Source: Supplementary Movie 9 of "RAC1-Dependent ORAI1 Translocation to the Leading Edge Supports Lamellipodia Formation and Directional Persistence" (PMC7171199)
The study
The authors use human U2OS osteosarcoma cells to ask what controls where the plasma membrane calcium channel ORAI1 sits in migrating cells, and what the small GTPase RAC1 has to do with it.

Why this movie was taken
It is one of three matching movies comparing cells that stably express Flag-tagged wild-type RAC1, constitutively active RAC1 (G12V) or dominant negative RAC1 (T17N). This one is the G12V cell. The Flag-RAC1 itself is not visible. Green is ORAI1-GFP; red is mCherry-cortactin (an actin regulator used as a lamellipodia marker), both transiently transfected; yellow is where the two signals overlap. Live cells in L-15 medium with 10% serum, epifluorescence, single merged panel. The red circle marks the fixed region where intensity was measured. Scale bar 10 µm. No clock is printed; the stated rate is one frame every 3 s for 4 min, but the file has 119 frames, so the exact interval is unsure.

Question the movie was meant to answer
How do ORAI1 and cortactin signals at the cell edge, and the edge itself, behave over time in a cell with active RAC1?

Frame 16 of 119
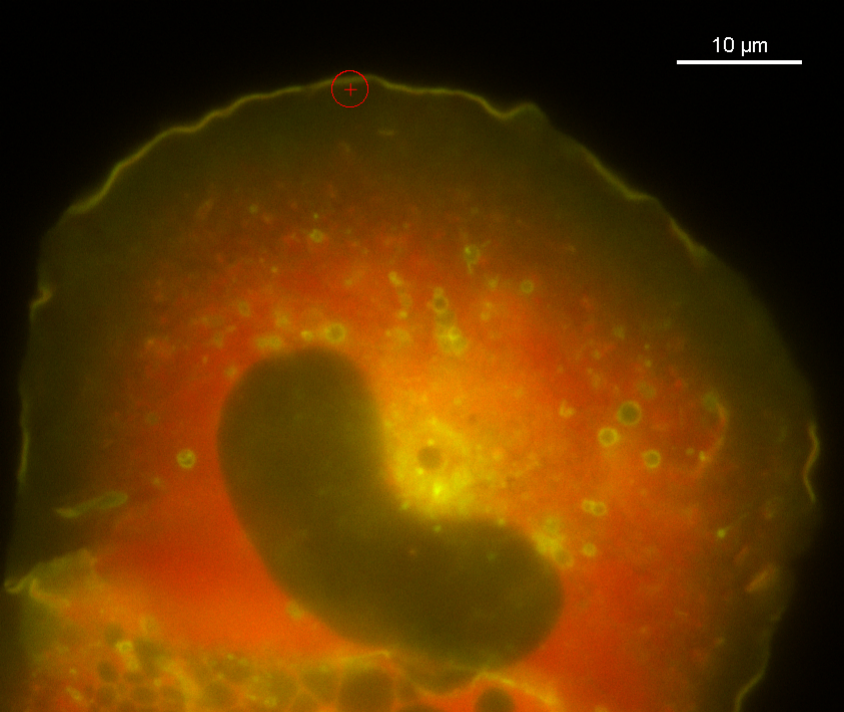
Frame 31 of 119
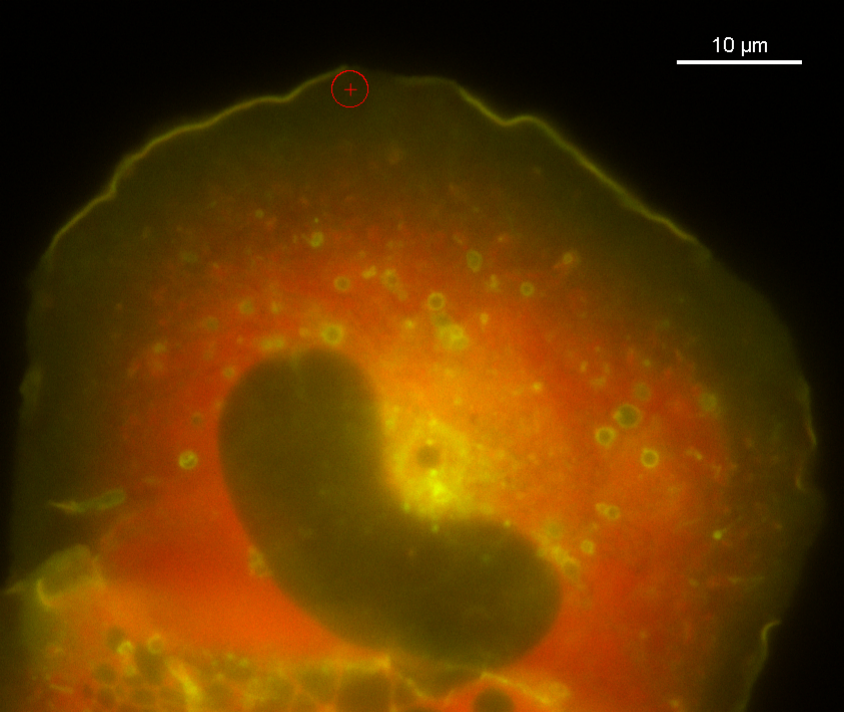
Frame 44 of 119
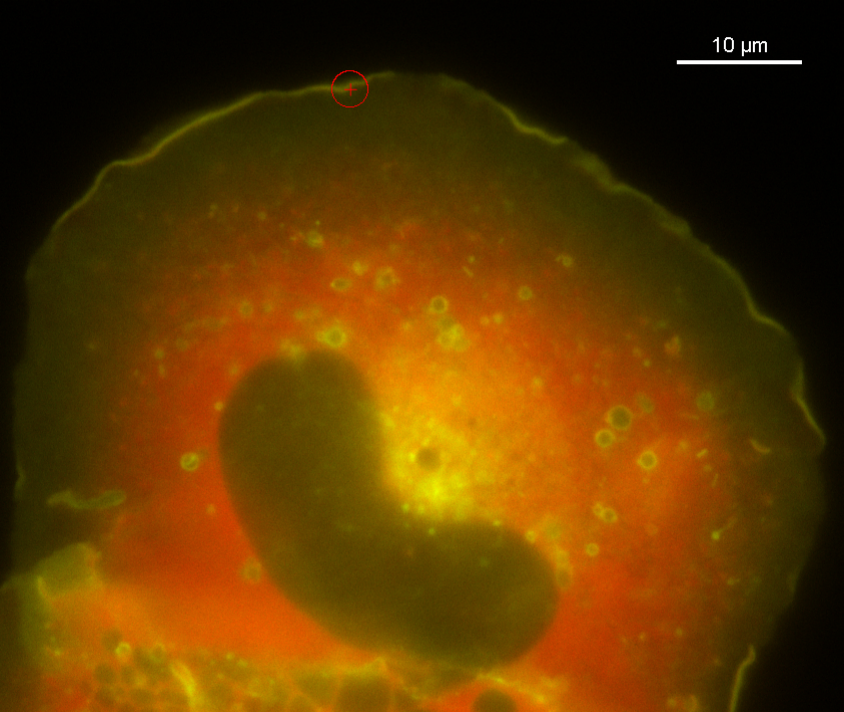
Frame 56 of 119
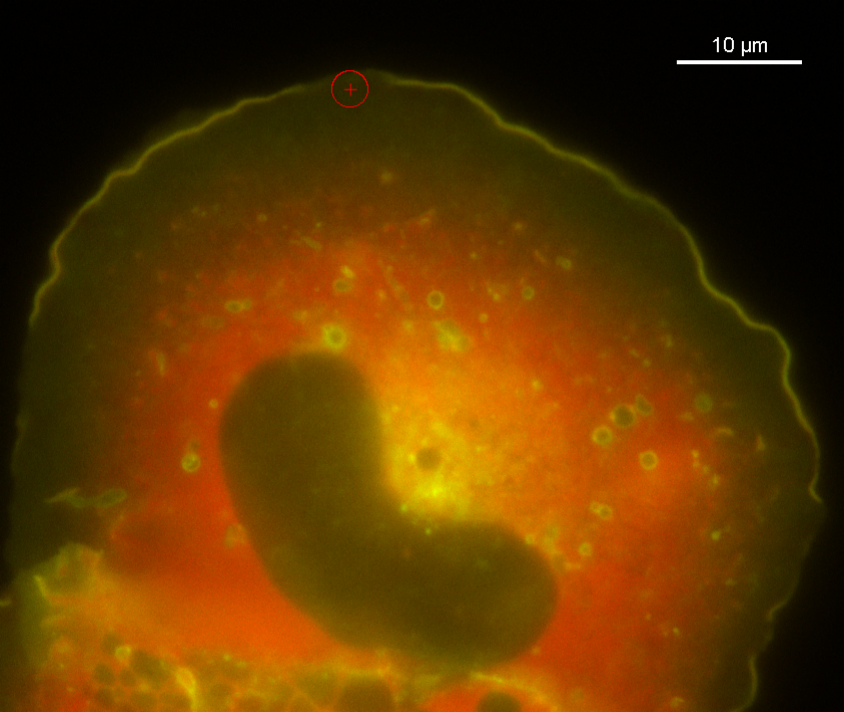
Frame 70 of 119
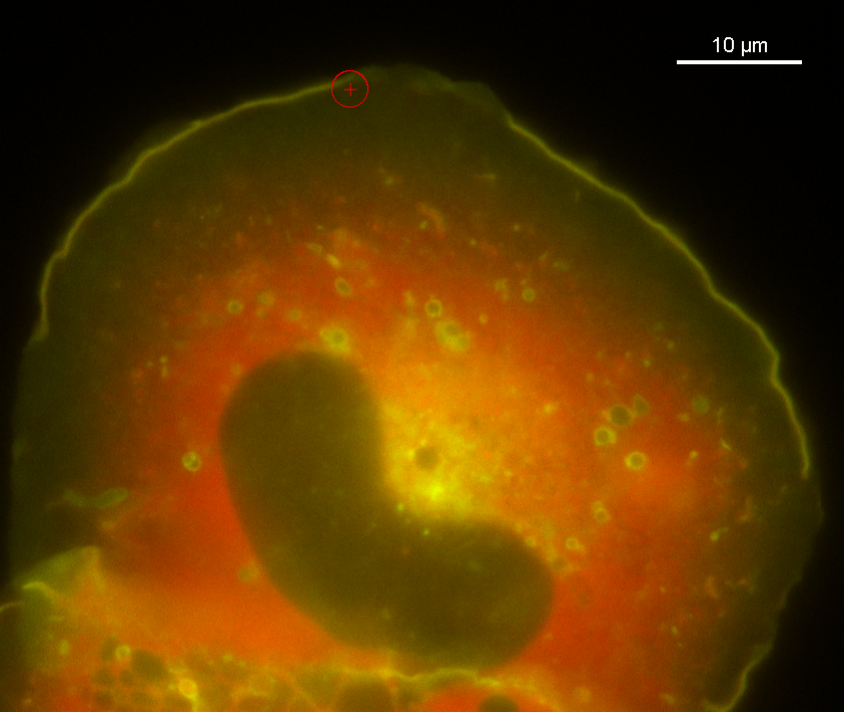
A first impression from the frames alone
A cortactin-rich dorsal fold curls into a ring, then loses cortactin while ORAI1 stays on the rim. Seen (per the running notes): the fold appears around frames 17-19, closes visually by about frame 25, then loses cortactin while the ORAI1 rim remains. This is one of the few places where the two markers part, although they move together at the edge. Established: new macropinosomes shed their actin coat, and in macrophages sustained RAC1 activity can stall cup closure. Inference: ORAI1 may be carried inward by macropinocytosis in a cell with active RAC1, which could lower or recycle surface channel. Sealing is not shown.

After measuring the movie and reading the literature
A fold becomes a ring; ORAI1 stays
In one cell carrying permanently active RAC1, one small membrane fold curls into a ring and then loses most of its actin-linked cortactin within about a minute and a half while the calcium channel ORAI1 stays on it, which looks like cell drinking but was not tested with any fluid marker.

What could not be tested comes first: there is no fluid tracer, no surface-only ORAI1 label, no depth and no plain membrane marker, and there is one cell per genotype. So sealing, cargo status and the role of RAC1 remain open.

Cells with active RAC1 ruffle strongly, and ruffles can fold over to trap fluid in macropinosomes. These are born in an actin coat and then shed it. The first reader thought one such birth was visible in the RAC1-G12V cell, with ORAI1 on its membrane.

The event is real: 1 complete event in 1 cell. Behind the right shoulder of the front, a short line carrying cortactin and ORAI1 appears at frames 16-19, bends into an arc, becomes a horseshoe at 23-24 and closes in outline at 25. By frame 56 cortactin has fallen 67% and ORAI1 13%. Whole-frame red is flat and red around the ring rises, so bleaching is not the cause. Older, brighter ORAI1 rings are dark in red, so bleed-through is not either. Some facts qualify it: cortactin pauses at frames 30-37, is not gone at 56, and when it finally nears background ORAI1 drops too.

How general is it? Weakly supported. An automatic search finds 39 of 180 cortactin-rich tracks that lose cortactin and keep ORAI1, against 10 of 153 when run backwards. By eye, though, these are mostly cortactin patches leaving small ORAI1 dots, with some old vacuoles; none is a second clean ring, and the search list omits the reference event. One other fold leaves an ORAI1 body. The wild-type movie shows no preferred order (4 of 39 each way), and the dominant-negative movie has 0 of 53. I saw no fold-to-ring event in either. I claim nothing about genotype.

The best explanation is ordinary macropinosome formation and uncoating, with ORAI1 as membrane, perhaps only as a passive passenger. The cortactin half-time of about 45-57 s fits published actin lifetimes, and the sequence matches the nearest paper opened. An open cup that collapsed is the main rival. In macrophages sustained RAC1 activation stalls cups; here one ring looks closed in a G12V line, but mutant level is unknown, so this is no contradiction.

The source paper uses the movie only for edge intensity. Figures 3, 4, 5, S6 and S7 were viewed; Figure 4 shows the rings, but nothing I found describes or scores them. My searches found ORAI1 endocytosis by other routes, and no ORAI1 on macropinosomes; the search covers open papers only.

This is a clear single example of a known process with a new passenger, modest in surprise and easy to test.

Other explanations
1. Open circular ruffle that collapses without sealing, about 25%. For: no tracer or depth; the body shrinks after frame 60; sustained RAC1 stalls cups in macrophages. Against: a compact ORAI1 ring persists over 30 frames after the peak.
2. A pre-existing ORAI1 vesicle met by a passing cortactin ruffle, about 10%. For: this does happen in the cell, e.g. the vacuole near x=705, y=402 from frame 1 and several tracks in a check. Against here: no green ring before frame 16, and both colours rise together.
3. Bleaching, focus or bleed-through, under 3%.
4. Secretory or Golgi-derived ORAI1 vesicle, as in T17N cells, about 3%: here the ring arises from a peripheral fold.
5. Not exclusive: ORAI1 is only a passive membrane marker. Likely, and untested without a plain membrane marker.

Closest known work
Nearest: PMC8590015 (opened): new macropinosomes emerge from ruffles coated in actin and lose the coat, with Phafin2. Same sequence; no ORAI1 in the passages read, no RAC1 mutant. New here: only that ORAI1-GFP stays on such a ring while cortactin falls, in 1 event.
PMC8236918 (opened): CYRI-A and actin timing on COS-7 macropinosomes, integrin uptake by this route. Similar timing, different cargo.
PMC8203412 (opened): persistent photoactivated RAC1 stalls cups in RAW264 macrophages. Different cell; here apparent closure in a G12V line of unknown mutant level.
PMC5428229 (opened by keyword): ORAI1 and cortactin at ruffles in U2OS; no macropinocytosis, endocytosis or internalisation passage was returned.
PMC9630563 (opened by keyword): ion channels on macropinosomes; no ORAI1 passage returned.
PMC7840751 (abstract only) and PMC7372555 (abstract only): ORAI1 endocytosis through a caveolin-binding motif and through flotillin.

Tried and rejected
Took the larger cortactin arc near x=710, y=430 for the event first; its ORAI1 ring is present in frame 1.
Bleaching, bleed-through and splicing tested and rejected.
Automatic count of coat-loss events: not used as a macropinosome count. It misses the reference event in its list, includes old green bodies, and has 10 of 153 time-reversed hits. The opposite pattern (green lost, red kept) is 7 of 244 forward in the main movie, 4 of 39 in S8 and 2 of 164 in S10, so S8 shows no preferred order.
The S8 fold at frames 28-38 curls but leaves no clear new ring.
Ring seeds in a check drifted onto neighbours, so those values describe the class, not each named ring.
Genotype comparison dropped: one cell each, and different ring abundance.
A check failed and a check returned nothing; rerun as 6 and 37.

